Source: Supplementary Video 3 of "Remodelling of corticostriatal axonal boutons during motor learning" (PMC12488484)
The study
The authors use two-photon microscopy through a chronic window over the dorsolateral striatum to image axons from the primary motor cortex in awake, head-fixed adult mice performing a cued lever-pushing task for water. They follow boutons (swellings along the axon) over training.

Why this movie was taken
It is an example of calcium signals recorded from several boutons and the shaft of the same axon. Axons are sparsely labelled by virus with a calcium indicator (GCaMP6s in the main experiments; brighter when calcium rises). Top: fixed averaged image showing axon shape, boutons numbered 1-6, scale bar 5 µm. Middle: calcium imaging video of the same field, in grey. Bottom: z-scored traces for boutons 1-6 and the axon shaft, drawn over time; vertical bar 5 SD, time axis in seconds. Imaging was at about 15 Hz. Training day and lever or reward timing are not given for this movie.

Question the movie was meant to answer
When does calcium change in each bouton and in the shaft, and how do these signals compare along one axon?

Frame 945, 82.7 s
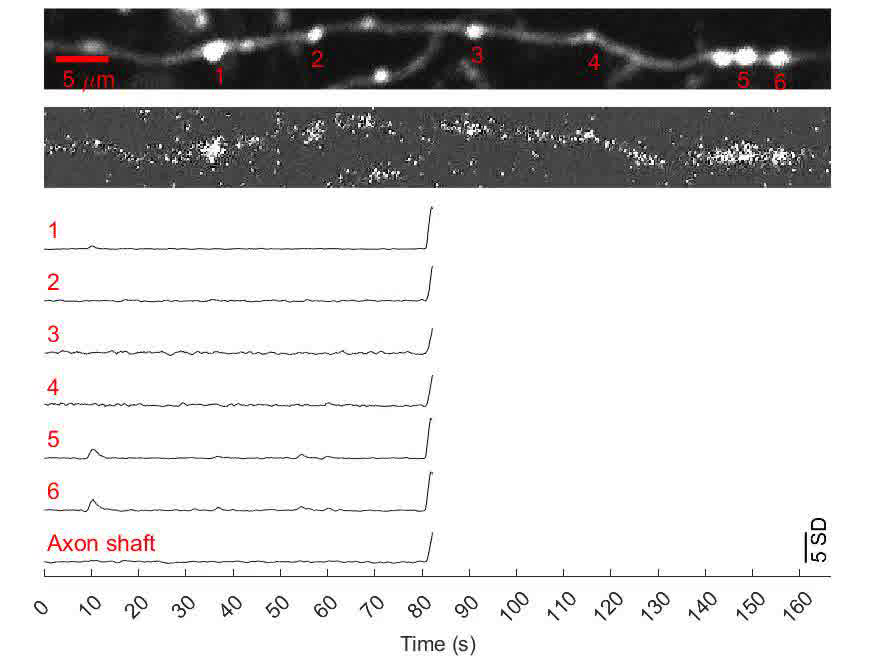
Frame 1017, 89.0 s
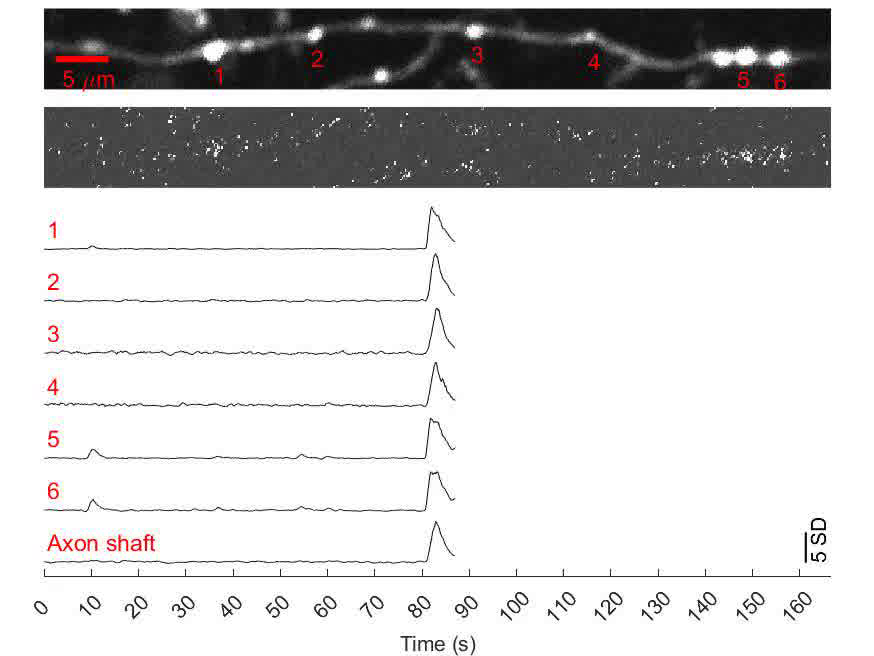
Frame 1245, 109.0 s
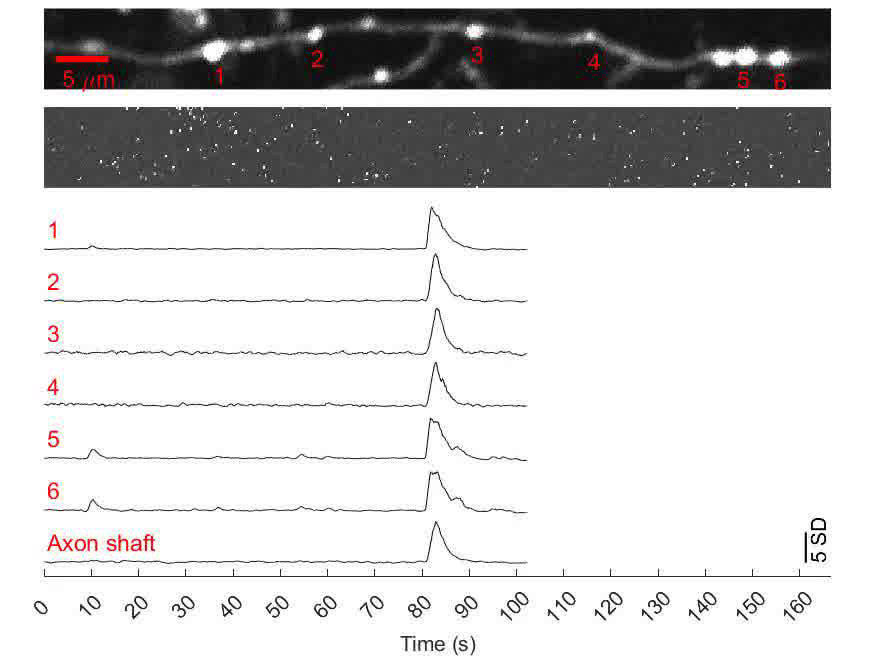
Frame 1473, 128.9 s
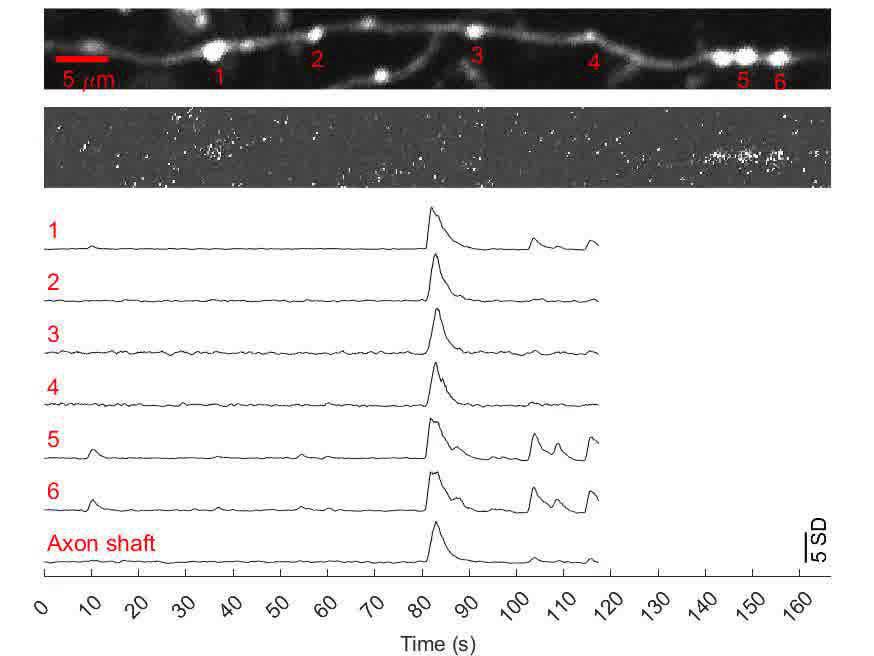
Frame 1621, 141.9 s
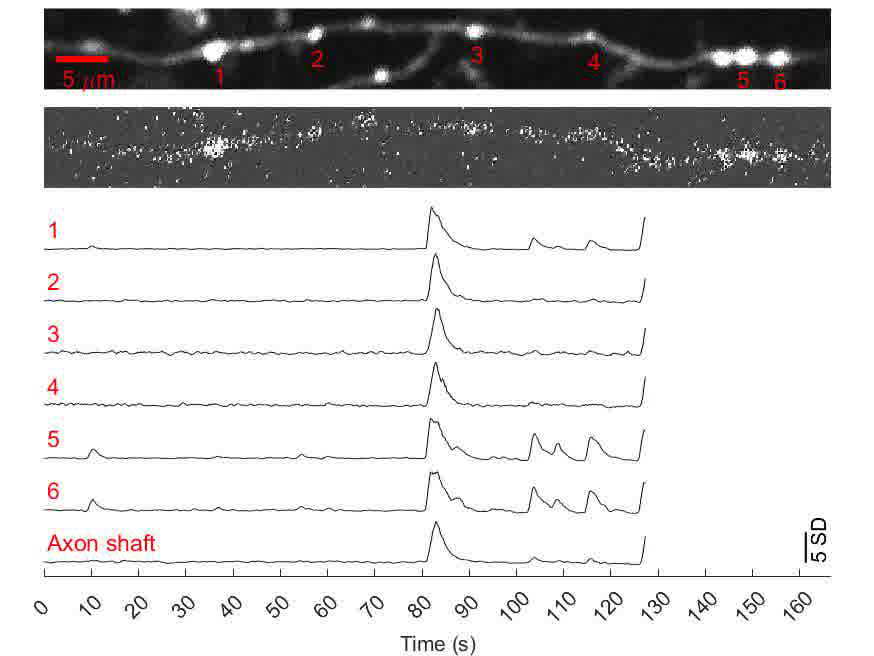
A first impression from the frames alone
Nearly the same calcium level in boutons 5-6 goes with either a silent or a fully recruited axon. Seen: near 104 s boutons 5-6 reach about 4 SD while boutons 2-4 barely exceed flicker and the shaft rises only 0.5-0.7 SD. Near 133 s boutons 5-6 reach only about 4.3-4.8 SD, yet boutons 2-4 and the shaft rise close to their largest values. At 82 s boutons 5-6 reached 6.2-6.6 SD, so a fixed ceiling near 4.5 SD does not explain the mismatch. Inference: a single ladder in which each site reads the same spike number through a fixed threshold does not fit easily. Either spike pattern matters (a short dense burst against a long train), or calcium entry is modulated site by site (5-6 depressed late, or 2-4 suppressed at 104 s by GABA-B, muscarinic or similar presynaptic inhibition), or some 5-6 events are partly local. Caveats: a 5-6 baseline drift of about 0.5 SD, z-scoring, and supralinear GCaMP6s.

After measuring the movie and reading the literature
Same bouton calcium, quiet or active axon
On one motor-cortex axon, two large swellings reach a similar plotted calcium level whether the rest of the axon is almost silent or strongly active; different sensitivity and speed at each site can account for most of this without independent local control, but that is not proved.

The mismatch is in the movie: one axon, one pair of events. Near 104 s boutons 5 and 6 rise to 3.9 and 3.8 SD while boutons 2-4 stay at 0.3-0.5 and the shaft at 0.7. Near 133 s they reach 4.3 and 4.2 while 2-4 and shaft reach 5.7-6.8. Bright-pixel counts agree, with a flat background.

What is missing comes first. There are no spikes, no raw fluorescence and no receptor block, so the cause is untested. A shared-drive model did not reach noise, the first reader's own criterion: its best error is 0.25 SD.

Peak values hide timing. The 133 s event is about twice as long in boutons 5-6, which lead the quiet sites and shaft in 3 of 3 large events. Each site plotted against 5-6 gives loops. The reader is right that one instantaneous curve per site fails, but local modulation is not required.

A shared drive with one decay time for all sites fails (0.40 SD). Letting threshold, steepness and decay differ by site reproduces both peaks on the published traces (0.27 SD). Such differences between boutons of one axon are established.

Processing may add to it. The authors divide by the 30th percentile of a 30 s sliding window, and around 128-133 s boutons 5-6 are quiet for only 15-30% of a centred window. Undoing a centred window lifts their late events, and held-out peaks are then predicted within 1 SD in 9 of 12 cases, against 1 of 12 uncorrected. The misses are bouton 2 at 128 s and bouton 4 and shaft at 133 s.

Several results speak against the baseline part. Only 1 of 3 alignments works; a forward window makes the mismatch worse and fits the quiet baselines equally well. The correction hardly improves the fit (0.273 to 0.253), and held-out tests were run for one alignment and scale. The panel shows no baseline shift, though it is a weak test. I therefore put late F0 inflation at even odds.

Local control is not excluded. A synthetic local event in 5-6 was absorbed almost without cost, and modest synthetic local changes gave errors no larger than the real one.

The paper plots this axon in Extended Data Fig. 7a and makes silent-shaft bouton events a main result, without the amplitude comparison. Extended Data Figs 10, 11, 12 and 15 were not opened. What is left as new is a modelling remark on a published example, so I score it low.

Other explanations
1. Depression of 5-6 late (about 15%). For: published peaks fall by about a third from 82 to 133 s; the uncorrected held-out test over-predicts 5-6 in 4 of 4 cases (by 0.9-1.5 SD), which depression would also give. Against: late F0 inflation gives the same sign, if the window is centred.
2. Suppression of 2-4 and shaft at 104 s by presynaptic receptors (about 8%). For: no direct evidence. Against: the same gap is seen in 4 of 4 smaller 5-6 events large enough to judge (10, 104, 109, 116 s), as a standing threshold would give. The 54 s event (0.6 SD) is too small to count.
3. Some 5-6 events are local (about 12%). For: the model cannot exclude it; a synthetic local event was absorbed (error 0.103 vs 0.092). Against: bouton 1, far away, and the shaft also rise at 104 and 116 s (1.8 and 0.7; 1.4 and 0.55 SD).
Power: synthetic local changes gave errors of 0.15-0.30 SD (35% or 70% drop of 5-6 at 133 s; silencing of 2-4 and shaft at 128 s). The real error, 0.25, is no smaller than several of these, so local modulation could hide in it.
4. A fixed instantaneous curve per site: rejected by loops and by the single-decay fit.
5. Focus drift, bleaching or a crossing axon (about 5%). Background is flat; the crossing axon at frames 1-101 is outside these events. Movement in depth was not tested.

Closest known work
Nearest: PMC12488484 (opened): same axon, same traces, same silent-shaft events. It counts peaks; what is left is only the comparison of amplitudes between two events and the modelling. PMC11195117 (opened, preprint): same F0 method. PMC6664352 (opened, review): more than 10-fold range of calcium per action potential across boutons of one neuron, and boutons exceed neighbouring shaft; no between-event mismatch. PMC3457933 (opened): calcium entry per spike varies among boutons of one axon in culture. PMC8060029 (opened, keyword search returned no passage): somatic spike-to-GCaMP6 transfer, known here only from its abstract.

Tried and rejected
First digitisation had label artefacts; redone. First model fit had not converged and would have wrongly rejected a shared drive; replaced. Forward simulation of F0 did not reproduce all the observed baseline offsets under any of the three alignments. Iterative F0 inversion followed a crash and an empty run. Panel grey level as a test of baseline shift: differences of 1-3 grey levels, uninformative. Searches found no report of this mismatch.

